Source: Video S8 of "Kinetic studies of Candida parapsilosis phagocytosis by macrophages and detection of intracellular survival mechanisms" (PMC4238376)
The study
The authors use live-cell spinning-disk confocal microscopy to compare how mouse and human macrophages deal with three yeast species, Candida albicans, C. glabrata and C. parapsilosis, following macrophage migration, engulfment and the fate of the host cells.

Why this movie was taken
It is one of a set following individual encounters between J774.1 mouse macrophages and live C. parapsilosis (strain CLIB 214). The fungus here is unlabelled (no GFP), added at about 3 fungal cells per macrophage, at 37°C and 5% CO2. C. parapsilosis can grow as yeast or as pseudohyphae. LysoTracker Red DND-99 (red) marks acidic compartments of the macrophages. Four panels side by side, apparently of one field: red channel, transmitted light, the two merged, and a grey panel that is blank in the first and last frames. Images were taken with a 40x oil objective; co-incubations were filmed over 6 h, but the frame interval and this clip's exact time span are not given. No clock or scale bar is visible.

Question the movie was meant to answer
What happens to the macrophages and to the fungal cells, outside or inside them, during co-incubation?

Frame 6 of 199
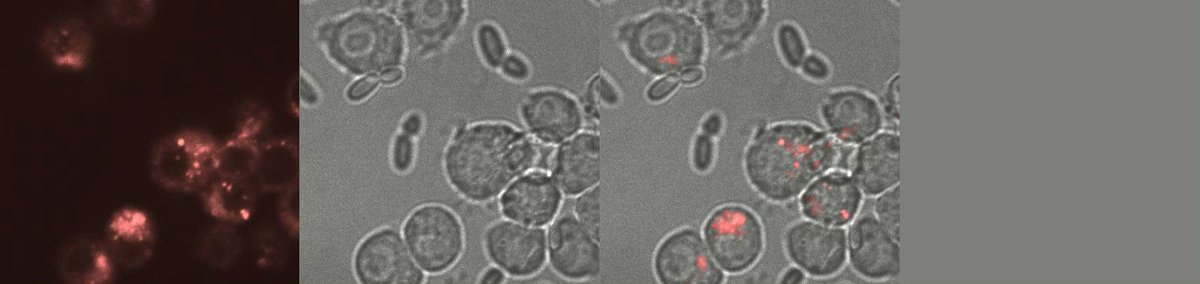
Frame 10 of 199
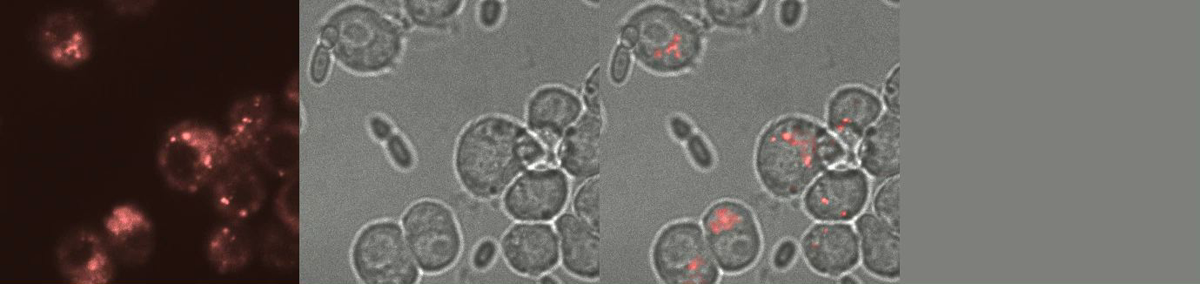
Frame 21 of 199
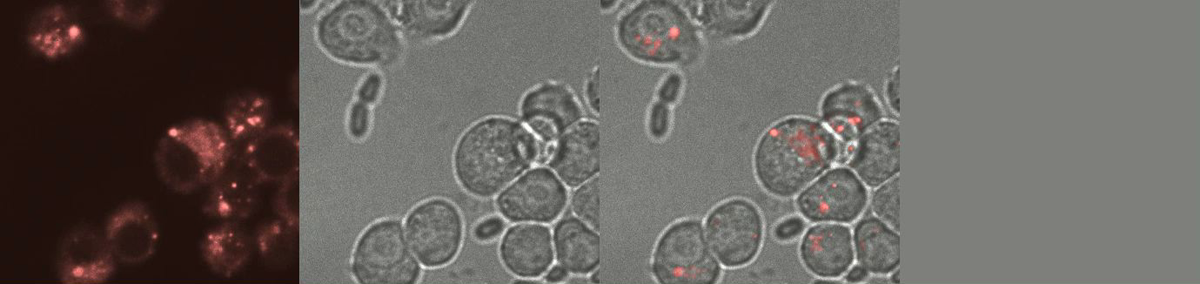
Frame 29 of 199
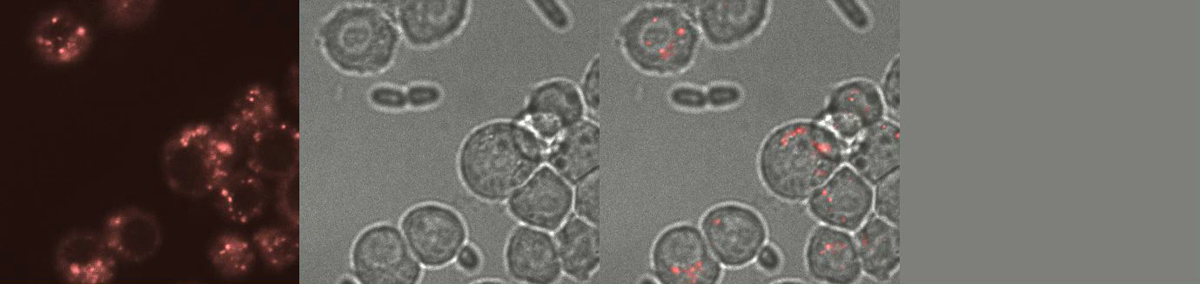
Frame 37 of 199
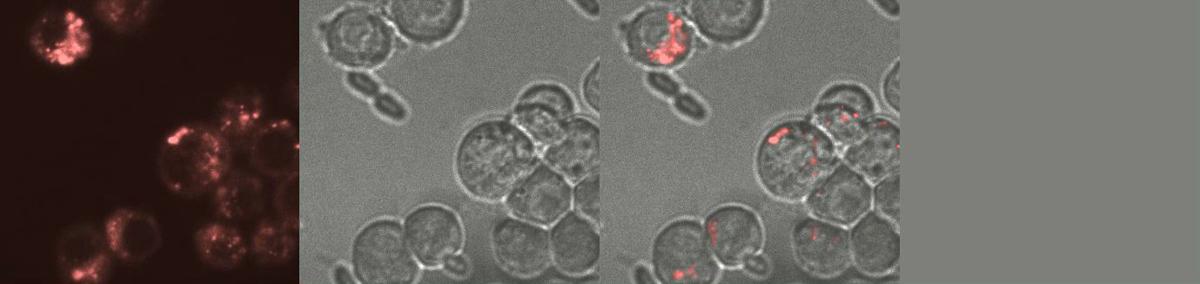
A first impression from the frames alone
Acidic crescents circle steadily round rounded macrophages, in opposite senses in different cells. Seen in the sampled frames: in the yeast-bearing lower macrophage the LysoTracker crescent lies at the top (6–12), then left (34–40), lower left (51–57), bottom (68) and right (97–102), roughly three quarters of a turn in one sense. The brightest flank body of the large macrophage moves the same way: upper left (17–34), left (57–69), bottom (85–86). The upper macrophage's cluster appears to go the other way: right (37–44), lower left (57–75), left (85), top (97–114). The earlier notes read these as reversible clustering and only a brief turn at 79–84. Opposite senses in one field argue against stage rotation or uniform flow. Inference: weakly adherent macrophages may roll, or the nucleus and centrosome may turn together inside the cell. After 159 the lower cell's crescent seems to reverse (left, top, right by 187).

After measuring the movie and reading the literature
Acidic compartments slowly circle inside one rounded macrophage
In 1 of 7 tracked macrophages the cloud of acidic compartments swept steadily about two-thirds of a turn round the cell over 100 frames while its attached partner did not turn; two other cells seemed to turn the opposite way, less regularly.

What could not be tested comes first. There is no nuclear, centrosomal or surface label, no z-stack and no yeast-free control, and no other movie of the paper opened has a LysoTracker time series. Cause and mechanism are therefore open.

Macrophages keep acidic compartments in a cloud beside an off-centre nucleus (established). The first reader saw these clouds circling steadily, in opposite senses in different cells. Measured in every frame, this is steady in 1 of 7 cells. In the lower, yeast-touched macrophage (A) the crescent advances 240° anticlockwise in frames 6-106, almost linearly (R2 0.98), whichever centre is used. The partner attached to it (B) and neighbour G barely move (-12° and -10°). The upper cell D and cell E turn about 200° the other way, but irregularly (p 0.06 each). The large cell C has several bodies drifting anticlockwise, including a vacuole seen without dye, yet its centroid jumps. F is too noisy. After frame 106 A reverses.

Chance matters here. A net turn this large is common in the best of seven wandering cells (64% of random-sign draws). A's steadiness is not: 0.3% for its linearity and 1.4% for ten of ten blocks in one sense.

Still neighbours and opposite senses exclude camera or stage motion. The A-B direction hardly changes (196-209°), and in frames 28-58 the touching yeast moves clockwise while the crescent goes anticlockwise, which speaks against rolling. But between about 76 and 98 the yeast moves the same way as the crescent, and it may slide. The nucleus appears to shift to the far side, partly by construction. The transmitted-light texture inside A turns in the same sense but less (6-16° against 26-50° per ten frames) with weak correlation, in a test whose synthetic control worked in three of four windows. The best reading, about even odds, is that nucleus and acidic cloud shift together inside a non-turning edge. Turning starts at about frame 14, before yeast contact at about 28, so the yeast did not start it.

The source paper does not report it: text, Figures 1 and 9 and the supplement are silent. The nearest paper opened describes nuclear and cytoplasmic rotation in Caco-2 cells at about 50°/h with fixed handedness. What remains new is the macrophage setting and the lack of a shared sense, resting on one firm cell.

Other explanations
1. Whole-cell rolling (about 18%). For: rounded cells, some tilt, yeast and crescent moving alike in about 76-98. Against: stable A-B direction, still partner B, yeast moving oppositely in 28-58. Surface beads are missing, so not excluded.
2. Lysosomes or centrosome reorienting toward yeast (about 12%). For: crescent and yeast share the lower-right sector by 66-105. Against: turning starts at about 14, before contact at 28-30; later yeast excursions (about +15° at 86, -75° at 107) are not followed.
3. Persistent random wandering or focus change (about 20%). For: net 240° in the best of seven cells is common (P 0.64), late reversals, weak transmitted-light support. Against: A's steadiness (P 0.003-0.014) and pattern correlation.
4. Stage motion, drift or splicing: excluded.
5. For C: movement in a rounded cell just before division; no DNA label.

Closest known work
Nearest opened: PMC12387757 (passages). Isolated Caco-2 nuclei rotate with circulating cytoplasm, about 50°/h, always clockwise, assigned to actomyosin. Same: slow joint turning of nucleus and cytoplasm; A would be about 90-160°/h (inferred interval). Differs: spread epithelial cells, fixed handedness, many cells, dorsal surface turns too. It cites nuclear rotation in melanophores and fibroblasts.
PMC9866147 (passages): macrophage microtubules from the centrosome and inward bead transport; no rotation in passages read.
Abstract only: PMC10354229 (pericentriolar endolysosome cloud in macrophages); PMC12582641 (keratocyte cell-body rotation); PMC3430961 (Candida blocks macrophage division).
Left as possibly new: macrophage cell type, LysoTracker as marker and opposite senses between cells; no match in searches of checks, which reach only titles and abstracts in PubMed Central.

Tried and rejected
Circle tracker of a check (lost cells). C's centroid (several bodies). Independent test of interior rotation in transmitted light: inconclusive and weaker than the red in A; its synthetic control failed in 1 of 4 windows. Simple sign-flip p 0.002 for A replaced by a seven-cell null: 0.014 for one-sign blocks, 0.64 for net size. Stage motion rejected by still cells B and G. Yeast contact as the starter rejected for A by timing. Video 1 viewed, static. Not runnable here: surface beads, nucleus or centrosome labels, 3D stacks, inhibitors, a no-yeast control.

